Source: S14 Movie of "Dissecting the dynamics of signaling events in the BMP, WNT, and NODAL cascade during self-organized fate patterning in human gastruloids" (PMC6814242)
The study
The authors grow human embryonic stem cells (hESCs) as micropatterned circular colonies, treat them with BMP4 as an in vitro model of gastrulation, and measure BMP, WNT and NODAL signalling over time, with and without inhibitors.

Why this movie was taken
It is one of a set testing whether WNT signalling depends on continuing WNT secretion. One colony of ESI017 hESCs with GFP inserted at the endogenous β-catenin locus is shown in greyscale. It received 50 ng/ml BMP4 at time 0 and 5 µM IWP2, which blocks secretion of WNT ligands, at 30 h. Non-membrane β-catenin is the readout of WNT signalling; membrane regions were masked out, so they appear black. Single panel; spinning disk, 20X, 5 z-slices per time point. Colony size 700 µm; no scale bar or clock. The caption gives 2–47 h after BMP4 (methods: 3–47 h, every 30 min); the file's 105 frames do not match that interval exactly, so time per frame is unsure.

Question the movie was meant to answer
How does the level and position of non-membrane β-catenin signal change over time in the colony, before and after IWP2 is added?

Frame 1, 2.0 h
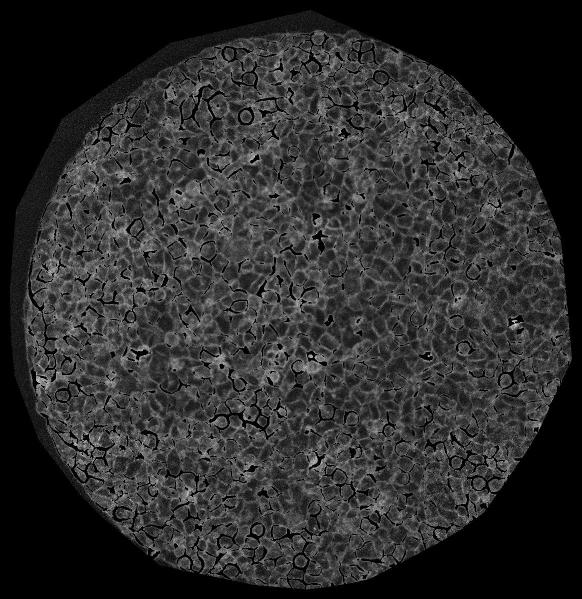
The colony is a confined epithelial sheet of pluripotent hESCs, in which β-catenin does two jobs. One pool links E-cadherin to actin at cell junctions. The other is cytoplasmic and nuclear, and is normally phosphorylated by the Axin/APC/GSK3 destruction complex and degraded. WNT ligand stops that degradation, so β-catenin accumulates and, with TCF/LEF, activates targets such as the primitive-streak gene BRA. Other work on these colonies shows that BMP4 induces WNT, which in turn induces NODAL, with BMP response becoming restricted to the edge. IWP2 blocks Porcupine, which WNTs need for lipidation and secretion; adding it at 30 h will test whether signalling, once started, still needs fresh ligand.

Two hours after BMP4, the cells hold a low level of non-membrane β-catenin across the whole disc, with dim interiors and no ring or centre-to-edge domain. Patches near parts of the margin are slightly stronger, but this is uneven and probably reflects cell packing or height rather than a WNT response. The cells are tightly packed and polygonal, as in an intact epithelium. Many thin junctional outlines escaped the mask, so some of this baseline is adhesive β-catenin. The colony looks essentially unpatterned, as expected before BMP-induced WNT has had time to build up.

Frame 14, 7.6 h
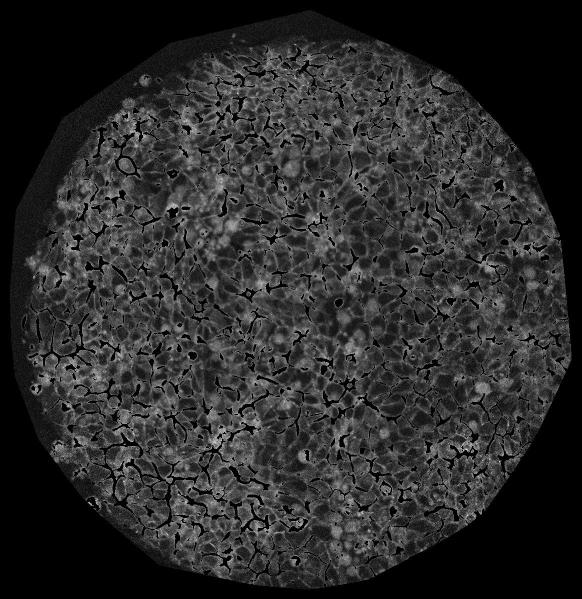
Five to six hours on, WNT signalling has not visibly switched on: the cells keep β-catenin low in their interiors, with no ring or graded domain rising above the uneven baseline. The destruction complex is therefore probably still clearing it. This fits a relay in which BMP4 must first induce WNT genes and ligand must then build up.

What does change is the epithelium itself. More junctions fall under the membrane mask, now as thick, branching segments, so cells may be concentrating β-catenin at contacts, although a shift in tissue height or focus could also do this. The closed circular outlines, probably rounded mitotic cells, become scarcer. Blurred, round, bright bodies accumulate from about 4–6 h, some clustered and a few just outside the margin. They are probably dying or extruded cells above the sheet, so their signal should not be read as WNT response. Along one stretch of margin the sheet has drawn inward and become ragged, suggesting local contraction or cell loss.

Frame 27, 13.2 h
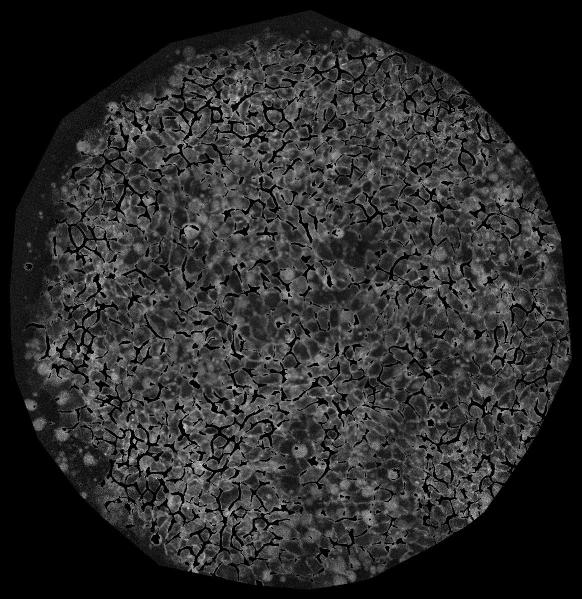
WNT signalling still shows no clear switch-on at 13 h. The cells keep β-catenin low in their interiors, with no continuous ring. The outer zone is patchily stronger than the dim central area, but its brighter patches vary between time points and coincide with dense junctions, so crowding or tissue height could explain them as well as early stabilisation. If BMP-induced WNT is already being made, it has not visibly outpaced the destruction complex.

The epithelium keeps remodelling. Masked junctions now join into more complete cell outlines, especially toward the periphery, which suggests more contact-bound β-catenin or taller, more tightly packed cells there. Closed oval outlines reappear, so their earlier scarcity was not a lasting fall in division. Along the already ragged margin, the sheet draws back further and rounded bodies collect in the vacated space, probably shed or dying cells. The interior cluster of such bodies persists to about 12.4 h, then thins, perhaps as loose cells drift away.

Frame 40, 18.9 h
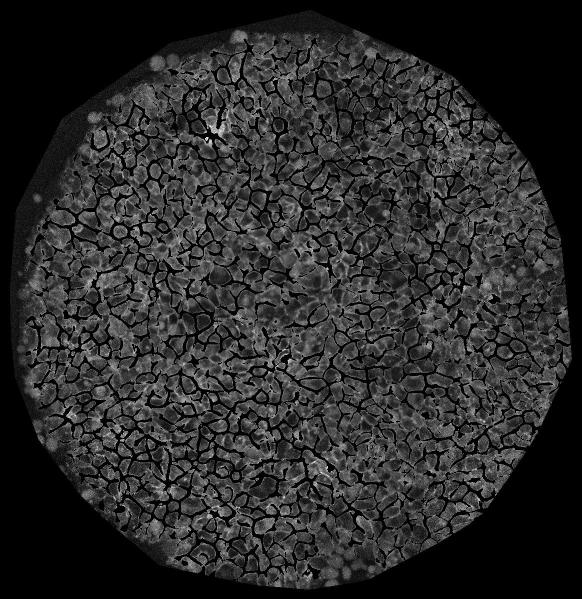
The colony is rebuilding itself as a more continuous epithelium, still without a clear WNT-signalling domain. The masked junction fragments join into nearly complete cell outlines, now reaching the formerly dim centre, with most of the gain after about 15 h. The cells probably hold more β-catenin at cadherin contacts, or have grown taller and denser so that more lateral membrane is sampled; better focus could contribute.

The retracted margin also recovers. Cells advance into the vacated space gradually, starting around 13 h and gaining most ground by about 17 h, and almost fill it by 18.9 h, while rounded bodies thin out there and in the interior. The earlier retraction was therefore reversible, with spreading, division or both replacing the lost cover.

Non-membrane β-catenin is now more even from edge to centre. Interiors may be slightly brighter, but no ring stands out, which weakens the earlier idea that the patchy outer zone was early stabilisation. One intense focus beside a thick junction, new at 18.9 h, is too local to indicate a tissue-level response.

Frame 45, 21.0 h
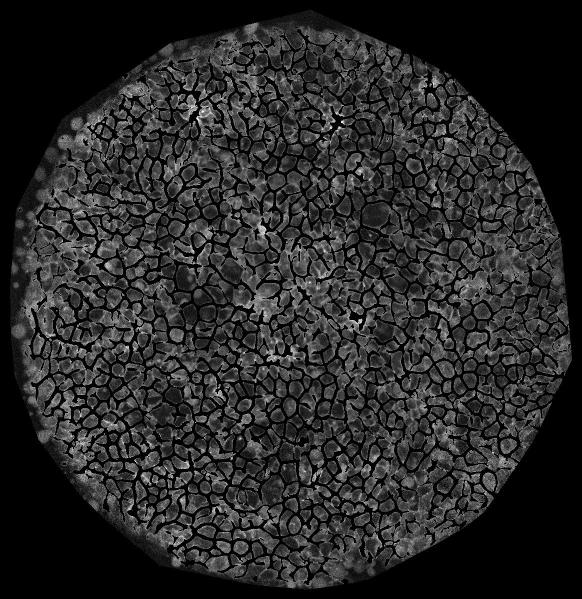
WNT signalling still shows no tissue-level switch-on, and the sudden sharpening of the junctional network is probably not a response of this epithelium. Between 19.7 and 20.2 h the masked junctions become nearly closed, smooth polygonal outlines and the whole colony brightens at once. Sister colonies, one without IWP2 and one given it at 15 h, jump at the same time point, so a shared handling or refocusing event is the likely cause. The brightening is gone by 20.6 h, but outlines stay somewhat sharper and cell interiors darker than before, as expected if the tissue is now sampled in a better plane; slower growth of contact-bound β-catenin may continue underneath.

More junctions converge into star-shaped knots with intense β-catenin around them. The first knot fades by 19.7 h; from 20.2 h several appear, many in the interior, and most shift or vanish between time points. They may be rosettes where cells constrict apically or leave the sheet, with adhesive β-catenin spilling past the mask, so I would not score them as WNT response.

Interiors become more heterogeneous: some broad cells stay dim beside brighter, crowded neighbours, with no ring forming. The sheet covers a little more of the formerly vacated margin, where rounded bodies still line the edge.

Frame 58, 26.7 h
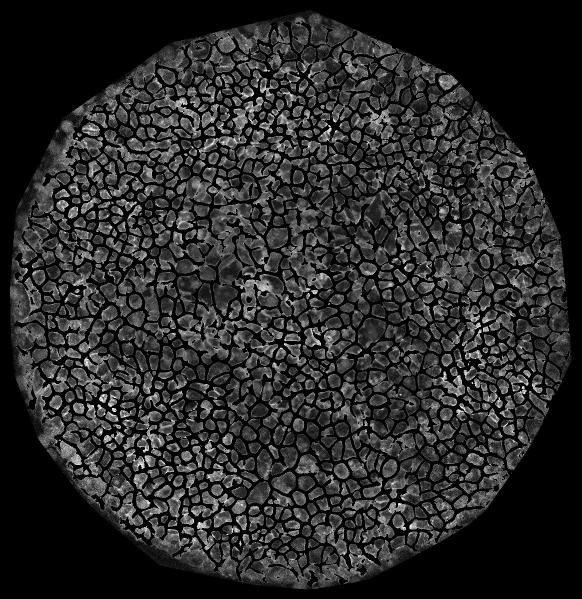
The colony may be starting its WNT response, before IWP2 is added. Cells in a broken zone just inside the margin hold more β-catenin in their interiors than most central cells. The brightening builds from about 22.8 h along one lower flank and persists there, and by 26.7 h other outer sectors show it too. That persistence distinguishes it from the earlier flickering patches, and it fits BMP-induced WNT ligand beginning to outpace the destruction complex. The zone is incomplete, however, and its cells are small and crowded with thick junctions, so packing and adhesive β-catenin could explain part of it.

Star-shaped knots keep forming and dissolving, notably in the centre at 23.6–25.8 h, and only a small central patch remains bright, so I still read them as remodelling.

At the very rim, cells look broader with fewer masked junctions, possibly flattening as BMP-driven edge differentiation begins. The sheet nearly fills the formerly vacated margin, and few rounded bodies remain.

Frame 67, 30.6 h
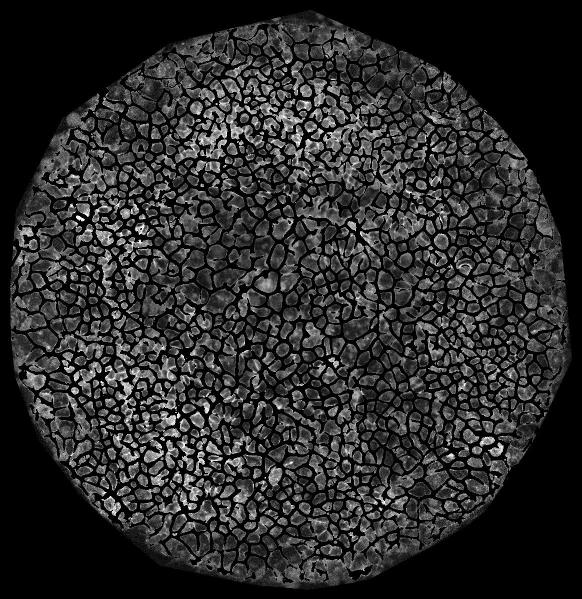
The colony now shows its clearest WNT-like domain so far. Cells in a broad band inside the margin hold more β-catenin in their interiors than cells at the centre or the outermost rim. The band strengthens in patches from about 28 h, and by 28.8 h it joins into an arc along the upper, left and lower-left sectors that persists to 30.6 h, while the opposite flank stays weaker. This supports the earlier hint of a response, presumably as BMP-induced WNT ligand restrains the destruction complex. The band's cells are still smaller and more crowded than their neighbours, so packing remains a partial explanation.

On both sides of the band, cells look broad and dim. Outside it, broad cells extend further inward from the rim, in keeping with edge differentiation, and the band may be shifting slightly inward. The central knot resolves into one bright cell or small cluster, again a local event.

IWP2 has been present for about half an hour at most, so this pattern essentially reflects the state before inhibition.

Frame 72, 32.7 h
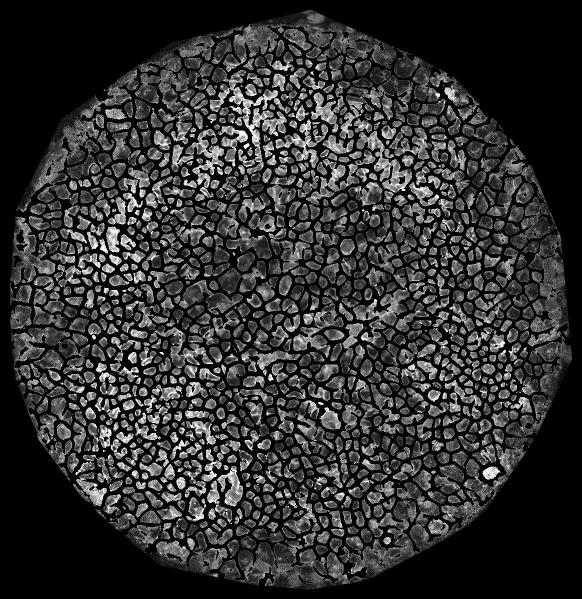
The colony's WNT-like domain goes on strengthening and widening through the first two to three hours of IWP2, with no sign that β-catenin is falling. Band cells gain signal gradually up to 32.3 h, apart from a small dip in the upper arc at 31.4–31.9 h, and the band's inner limit moves from about 160 to nearly 180 µm inside the margin. By 32.7 h the arc also reaches further into the upper right.

The extra brightness at 32.7 h itself should not be read as signalling. The whole colony, dim rim and centre included, brightens at that one time point, and sister colonies without IWP2 and with IWP2 from 15 h show a break in the same frame. Handling or refocusing shared by all the colonies is the likely cause, possibly the drug addition itself, in which case exposure began later than the labels suggest.

Continued strengthening does not yet show independence from secretion: IWP2 stops new WNT from leaving cells, but ligand already outside them, or bound to receptors, can probably still restrain the destruction complex for a while.

The bright central cell or cluster fades by about 32.3 h, and a streak of elongated cells brightens near the centre by 32.7 h. A single intense body near the lower-right margin is probably a rounded or dying cell.

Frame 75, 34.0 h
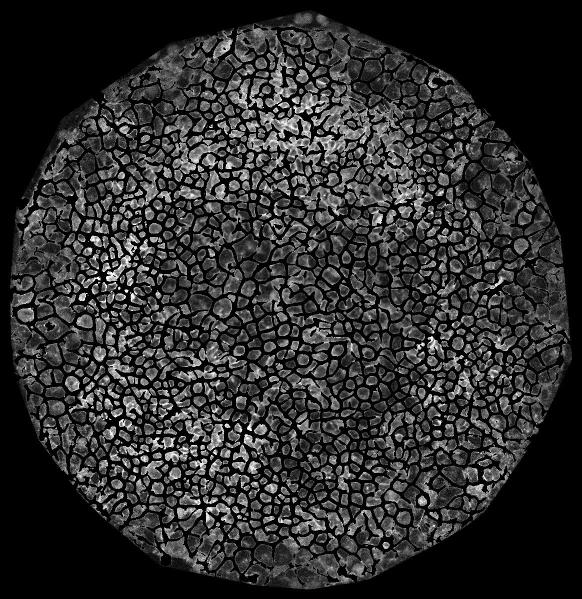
The WNT-like domain holds its gains about three to four hours into IWP2. Band cells lose the sudden brightness of 32.7 h by 33.2 h, but so does the rest of the colony, and the transient is shared with sister colonies, so it says nothing about the drug. Set against 30.6 h, band cells at 34.0 h hold about a tenth more non-membrane β-catenin in the upper, left and lower-left sectors, and the upper-right and right flanks have also risen. The inner limit stands about 185 µm from the margin.

The free β-catenin pool therefore shows no decay yet. Remaining extracellular or receptor-bound WNT could still be restraining the destruction complex, or stabilisation may no longer need new ligand; crowding in the band remains a partial explanation.

Star-shaped knots appear at 33.2 h near the centre and in the lower-left band, then fade or are replaced elsewhere, consistent with continued local remodelling. The intense body near the lower-right margin is gone by 33.2 h, fitting a transient rounded or dying cell.

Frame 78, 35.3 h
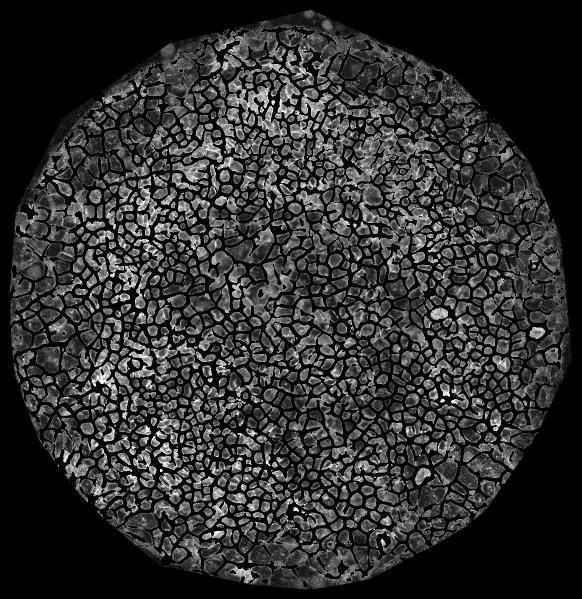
The colony's WNT-like domain spreads inward about five hours into IWP2, without losing strength overall. Signal in the outer band stays nearly level from 34.0 to 35.3 h, with small sector-to-sector fluctuations, while cells just inside it gain non-membrane β-catenin and the inner limit reaches about 200 µm from the margin. The right and lower-right flanks also rise slightly. Cells that were dim when the drug was added are thus still switching on, which is hard to explain by slow decay of an already stabilised pool. Either remaining extracellular WNT still reaches them, or the response can pass inward without newly secreted ligand; packing could still add to the apparent gain.

Near the centre, a cluster of broad, dim cells persists through the interval. Just beside it, cells surround a small masked spot from 34.5 h, possibly a rosette or extrusion site. A few isolated bright oval cells on the right flank are probably rounding for division or dying.

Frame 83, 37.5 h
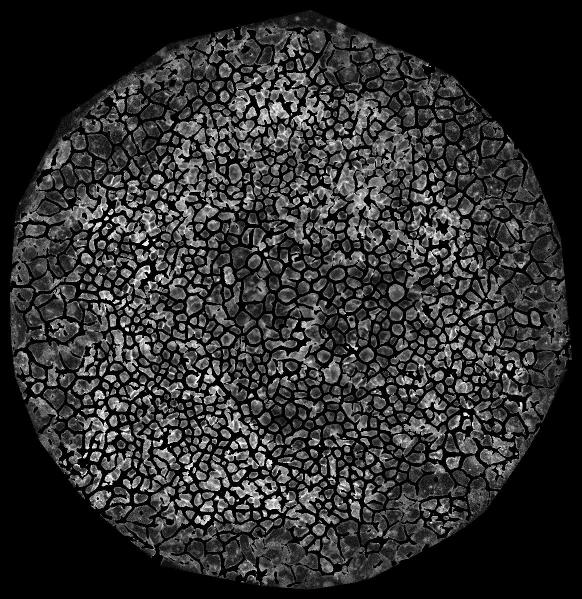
The colony keeps its WNT-like domain about seven hours into IWP2, and the domain now looks more like a ring. Cells in the lower sector gain most, and the sheet just inside the band goes on rising, so the inner limit reaches about 230 µm from the margin. Left and lower-left cells stay strong with little net change, and the lower right remains the main weak stretch. Central cells look dimmer and more sharply outlined from about 36.6 h, so part of the gain in contrast comes from the middle.

If the signal needed freshly secreted WNT, the destruction complex should probably have cleared much of the free pool by now. A sister colony without IWP2 shows a similar ring at this time. The match favours stabilisation that outlasts secretion, though long-lived ligand, incomplete inhibition or crowding in the band remain possible.

Broad, dim cells persist near the centre and along the rim. A bright rounded cell near the centre at 36.2–36.6 h is no longer distinct by 37.0 h, fitting a transient division or death.

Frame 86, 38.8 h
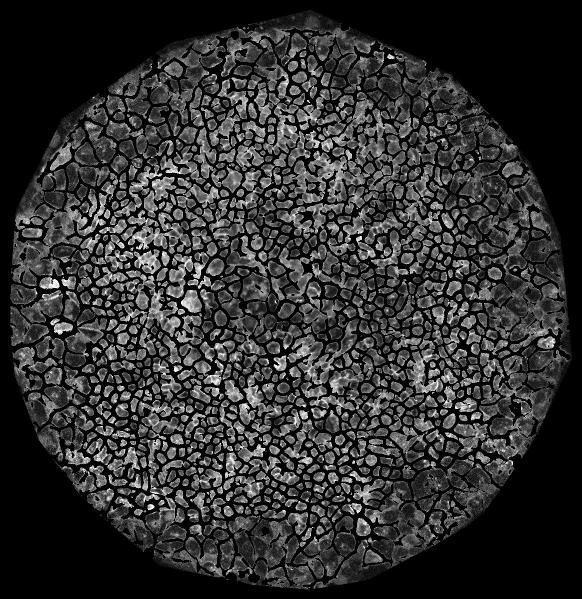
The colony's WNT-like domain moves inward about nine hours into IWP2. Cells left of centre and below the centre gain non-membrane β-catenin, the zone about 240 µm inside the margin rises by nearly a fifth, and the inner limit reaches roughly 250 µm, leaving only the middle dim. Over the same time the outermost part of the band loses a little signal, most in the lower-left and lower sectors, while its deeper part does not. The ring is therefore widening at its inner side and fading at its outer side, rather than losing β-catenin throughout.

The outer loss could reflect ligand running down, edge differentiation or flattening of cells near the rim. The inner gain has to be new accumulation, or new arrival of cells with high β-catenin, and is the opposite of what a simple collapse after the secretion block would give.

A large cell left of centre brightens by 38.8 h, while a bright star-shaped knot below the centre peaks at 38.3 h and shrinks. Among the broad, dim rim cells, a few compact, intense bodies appear, mostly at 38.8 h, probably dividing or dying cells rather than WNT responders.

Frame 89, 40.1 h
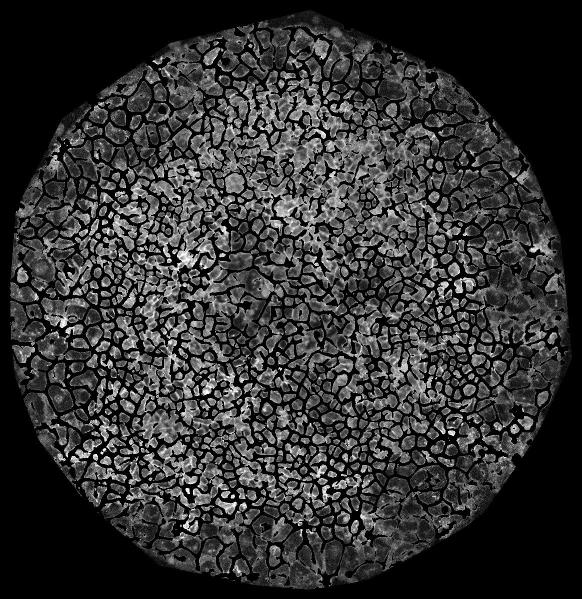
The colony's WNT-like domain keeps advancing inward about ten hours into IWP2. Cells in a broad upper arc, reaching from well inside the margin toward the centre, hold more non-membrane β-catenin, most evenly at 39.6–40.1 h. Left and lower-left cells stay strong, and the dim central territory shrinks to an irregular patch as the inner limit reaches about 275 µm from the margin. Outside the domain, broad, dim cells form a wide rim, so the outer boundary looks sharp.

Since about 29 h the inner limit has moved steadily, at roughly 13 µm per hour, which argues against simple decay after ligand loss. Cells carried inward cannot easily explain this: labelled cells in another colony of the same study drift inward by well under 2 µm per hour on average. A signalling front passing through largely stationary cells is the better reading. Junctions in the upper arc are only patchily masked, so some adhesive β-catenin probably adds to its signal.

The bright cell left of centre is no longer distinct by 39.2 h. One intense body at the left rim breaks into small bright fragments by 39.6–40.1 h, in keeping with cell death.

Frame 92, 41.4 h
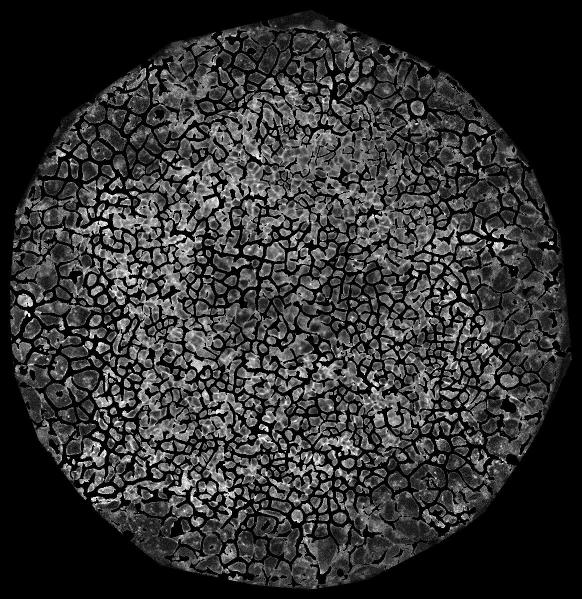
The colony's WNT-like domain closes further on the centre about eleven hours into IWP2. Cells in the upper, left and lower sectors remain above the dim centre and the broad-celled rim at every time point, and the cells around the central patch gain a little more non-membrane β-catenin, bringing the inner limit to about 300 µm from the margin. The upper arc is slightly softer by 41.4 h, within the usual fluctuation. Stabilised β-catenin is thus still appearing in new cells well after the block on ligand secretion.

The main local change is near the centre. The broad, weakly outlined cells there at 40.1 h border a bright star-shaped knot at 40.5 h, become partly enclosed by thick junctions at 40.9 h, and by 41.4 h give way mostly to smaller cells with closed outlines. Local contraction, extrusion or neighbour exchange could explain this, as could a change in the tissue level sampled. The new outlines enclose only moderate signal, so this is probably remodelling rather than WNT activation.

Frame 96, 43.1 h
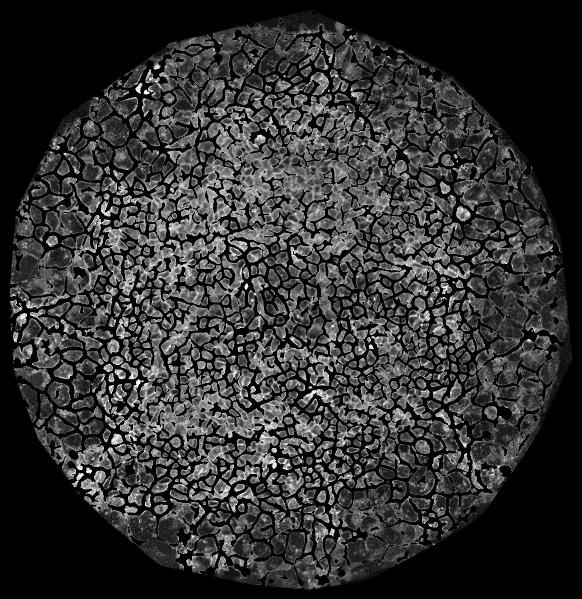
The colony's WNT-like domain now reads as a broad, more even disc with less ring-like contrast, about thirteen hours into IWP2. Two changes flatten it. Cells around the shrinking central patch gain non-membrane β-catenin, while the outermost cells of the former band lose some, most clearly on the right flank and to a smaller degree at the left after 42.2 h. A few dim cells persist at the very centre. The signalling front has therefore nearly reached the middle, and the oldest, outer part of the domain is fading as the broad-celled rim encroaches on it; crowding that evens out the sheet could contribute. Signal across the interior still exceeds that in the rim, so a general collapse after the secretion block remains unsupported.

Junctions converge into a small new knot near the centre at 43.1 h, a bright arc of cells appears below the centre, and other knots form in the upper-left and lower-left rim, probably local constriction, extrusion or cell death rather than WNT activation.

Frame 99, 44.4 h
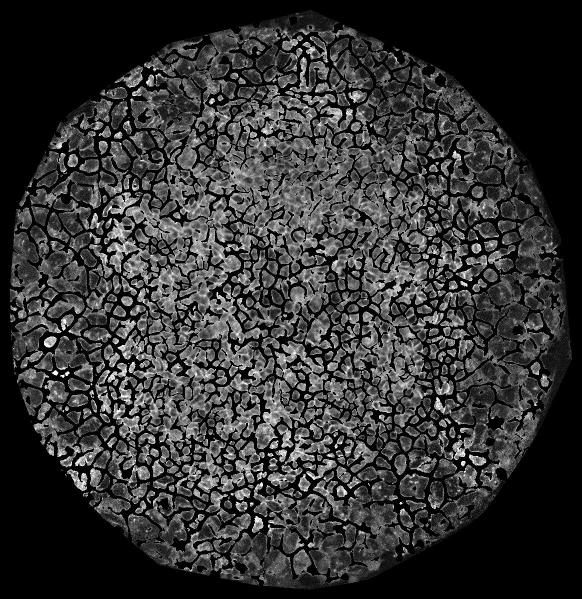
The centre of the colony joins the WNT-like domain about fourteen hours into IWP2. The middle, dim since the domain first formed, gains roughly a tenth in non-membrane β-catenin between 43.1 and 44.4 h, and the territory around it now matches or exceeds the old outer band. Cells still switching on this late make persistence of a pool stabilised before the block an incomplete explanation: either the response spreads without newly secreted WNT, or residual ligand or incomplete inhibition still supplies some.

A few dim cells with closed outlines persist among brighter neighbours near the centre, so the inner territory is not yet uniform. Along the left border, cells brighten slightly in patches at 43.5–44.0 h, a small fluctuation on an otherwise level border. The bright arc of cells below the centre is gone by 43.5 h, fitting transient local remodelling. At the lower right, large, dim cells still border the smaller, brighter interior cells.

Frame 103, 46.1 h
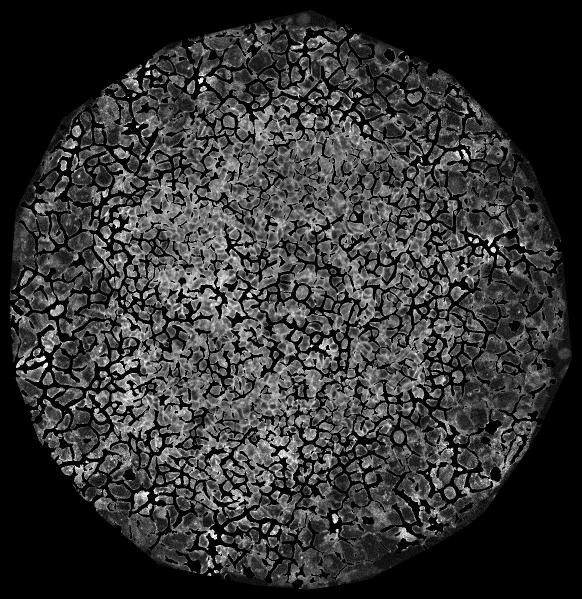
The colony's WNT-like domain becomes nearly uniform about sixteen hours into IWP2. Cells at the very centre gain more non-membrane β-catenin and the dim cells with closed outlines become fewer, so the middle now about equals the rest of the interior, while the former outer band drifts slightly down and its left border softens. Cells left of centre become relatively brighter from about 45.3 h. The front has thus effectively reached the centre, leaving a plateau bordered by the broad, dim rim cells. Stabilisation that spreads and lasts without new WNT secretion fits best, although incomplete inhibition, lasting ligand and crowding are not excluded.

Below the centre, a bright oval cell at 44.8 h gives way to compact bright pieces at 45.3 h, then a smaller body and a knot, probably cell death or extrusion. In the rim, cells form several star-shaped knots, most obviously on the right at 46.1 h, so local remodelling continues there.

